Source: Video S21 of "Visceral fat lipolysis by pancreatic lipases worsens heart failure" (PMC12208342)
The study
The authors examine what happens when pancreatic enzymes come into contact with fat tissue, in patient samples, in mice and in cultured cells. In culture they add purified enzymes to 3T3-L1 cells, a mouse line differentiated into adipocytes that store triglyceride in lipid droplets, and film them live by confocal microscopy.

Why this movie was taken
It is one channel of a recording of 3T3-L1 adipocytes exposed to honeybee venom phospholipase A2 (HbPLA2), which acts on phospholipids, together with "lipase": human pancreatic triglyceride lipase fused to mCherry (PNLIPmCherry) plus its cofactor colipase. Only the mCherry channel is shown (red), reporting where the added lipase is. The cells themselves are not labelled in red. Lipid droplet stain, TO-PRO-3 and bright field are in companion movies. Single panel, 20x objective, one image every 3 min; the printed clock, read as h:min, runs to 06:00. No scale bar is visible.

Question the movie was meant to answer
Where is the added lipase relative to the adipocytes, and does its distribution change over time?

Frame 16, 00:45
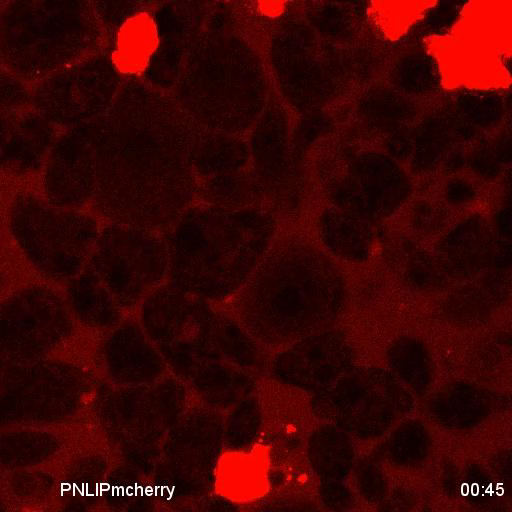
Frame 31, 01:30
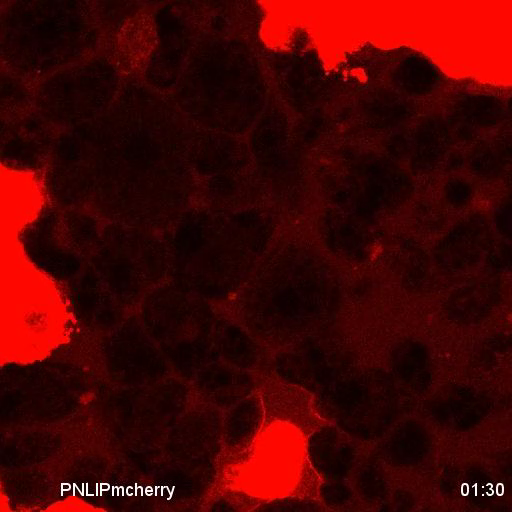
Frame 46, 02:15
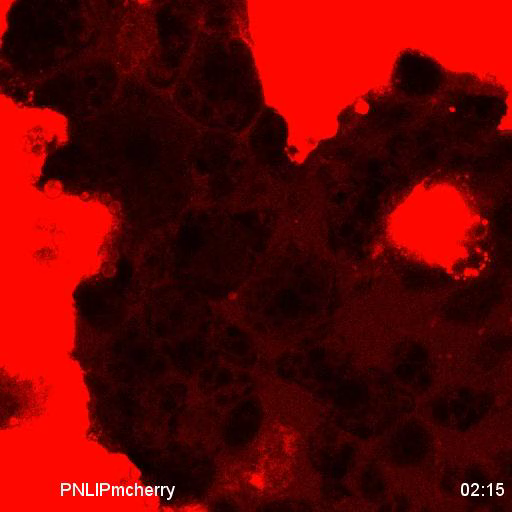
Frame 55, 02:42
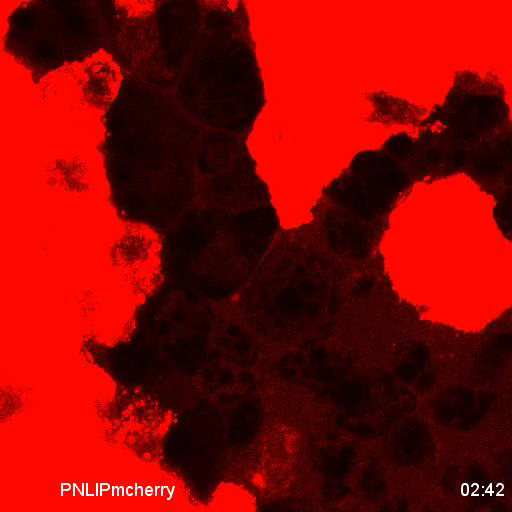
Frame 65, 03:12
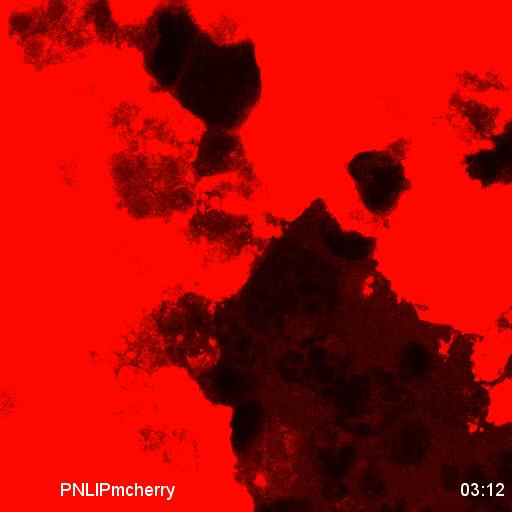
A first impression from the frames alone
Spent sites that had released lipase are covered again when the later front reaches them. Frames: both early masses fade to mottled remnants only modestly above the medium (about 01:30 and 02:15). The upper-left site is overrun around 02:51-03:12. The bottom remnant brightens again from about 03:48 and is largely saturated by about 04:15. According to the notes, droplet stain was lost there before the first release. Inference: if lipase left because its fat was consumed, recapture suggests binding material arrived from neighbours, such as released triglyceride, fatty acid or monoglyceride. It would mean lipid redistribution contributes to the front as well as membrane failure in each cell.

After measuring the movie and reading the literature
Emptied fat-cell remains get covered by lipase again
In one film, the two spots where fat cells lost their stained fat and then their bright added lipase were later covered by lipase again as a bright mass spread in from next door, and that mass also covered bare dish.

What is missing comes first. One plane, saturated display and no lipid chemistry mean that arrival of fat from neighbours is untested. The timing test I could run is split: LipidTOX rises before lipase at one debris object, with it at another, after it at the third. And under orlistat a lipase-rich mass still crosses bare dish beside cells with visible droplets, so massive fat digestion may not be required.

What is seen is firm but small. Of four early lipase masses, two emptied, and both were covered again: 2 of 2 sites, one film. Their LipidTOX had collapsed mostly before the lipase left. Bright field shows a translucent halo around the bottom cell during the early mass and only granular debris afterwards. Tracking that debris shows that the same objects brighten; the eastern piece goes from 24 to 254 between frames 88 and 120, after the large display change. The first reader's dates are early: at 03:12 the upper-left site is 34% saturated, and at 04:15 the bottom site is 56%.

Reload proceeds from the edge of the existing mass, well above chance (0.93 and 0.95 against 0.47 and 0.19), but never-filled cells fill in the same way (0.89 against 0.20). Spent debris is thus not special: it lies in the path of a spreading edge. The stronger evidence is bare medium. Twelve of 14 cell-free patches become more than half saturated by 04:15. In eight of the 12 the bright-field grain rises at that moment, in six LipidTOX does, and in ten each does by an hour later. Four patches redden with little visible grain, as an overlying sheet or haze might produce.

I therefore accept that, in this field, lipase builds up outside cells as well as within them, which the paper's phrase "through the cytoplasm" omits. I accept the first reader's lipid-redistribution mechanism only as plausible, about 0.45. Phospholipase products or membrane material binding lipase would serve too; orlistat spares the bee enzyme. Nor is it shown that lipase first left because its fat was consumed: under orlistat only four of seven masses kept at least 70% of their red, and one kept a quarter.

The source shows 0, 1 and 6 h and not this cycle. Product phases extruded from digesting oil are long known. Lipase leaving and re-covering adipocyte debris is what remains, from two sites in one recording. Unsaturated z-stacks with labelled donor fat would settle it.

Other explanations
A. Overlying or out-of-focus sheet, not material inside the debris. For: one saturated plane; 4 of 12 patches redden without a 1.5-fold grain rise at onset; the smooth gap by the bottom site goes 64 to 237 with green below 1, then 145 after the display step. Against: eastern debris rises to saturation late, at lower display setting. Not excluded, 0.4; compatible with a spreading mass.
B. Spreading non-fat material (phospholipase products, membrane, protein with lipase). For: orlistat field; orlistat does not block HbPLA2 (Figure 4A). Against: some droplets do vanish inside the orlistat mass, so local escape from inhibition is possible; LipidTOX rises late in the main film; no comparable mass in HeLa, but that film has lipase without HbPLA2, so it is a weak control. 0.35.
C. New binding sites in old debris with nothing arriving. Against: contiguity above random, invasion of bare medium. 0.1.
D. Display steps, bleaching, drift or wrong cell. Rejected as cause, below 0.05; display exaggerates completeness at 04:15.
E. Early loss is leakage, not fat consumption. For: in orlistat, relative to f10, only 4 of 7 masses keep at least 70% of red at f121 and one keeps 25%, so loss can occur with lipase inhibited. Against: fat stain vanished first at both sites. Not excluded, 0.35.

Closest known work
Nearest: PMC8231029 (opened, passages): review in which pancreatic lipase digestion of oil makes separate product phases, with a shell that breaks and extrudes undigested lipid (Patton and Carey 1979). Same: material spreads from digested fat. Differs: digestion fluids, no cells, no labelled lipase, no reload. PMC12208342 (opened, source): same recording, lipase entry and droplet loss only. PMC4884793 (opened, passages): liquid-crystal and viscous phases as oil droplets shrink; no adipocytes or labelled lipase. PMC11684810 (keyword reading only): lipolysis in pancreatitis, nothing matching. Left as new: lipase leaving and re-covering dead adipocyte debris, and covering bare dish, in 2 sites of one film. Searches 25-27, 30-32, 37 found no report of it.

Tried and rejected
Display steps as cause (1, 5, 23). Whole-window phase correlation (correlation mostly below 0.3, unreliable; replaced by tracking, 20 and 23). Bleaching (20). TO-PRO-3 at the sites (below 9 during reload, uninformative, 14). Automatic 'lost site' list in a check, mostly medium at the early display setting. Contiguity alone as support for lipid transfer: never-filled cells give the same (39). Orlistat as proof that release needs digestion: withdrawn after recounting from f10 (23). HeLa as proof that fat is needed: withdrawn, no HbPLA2 there (41).

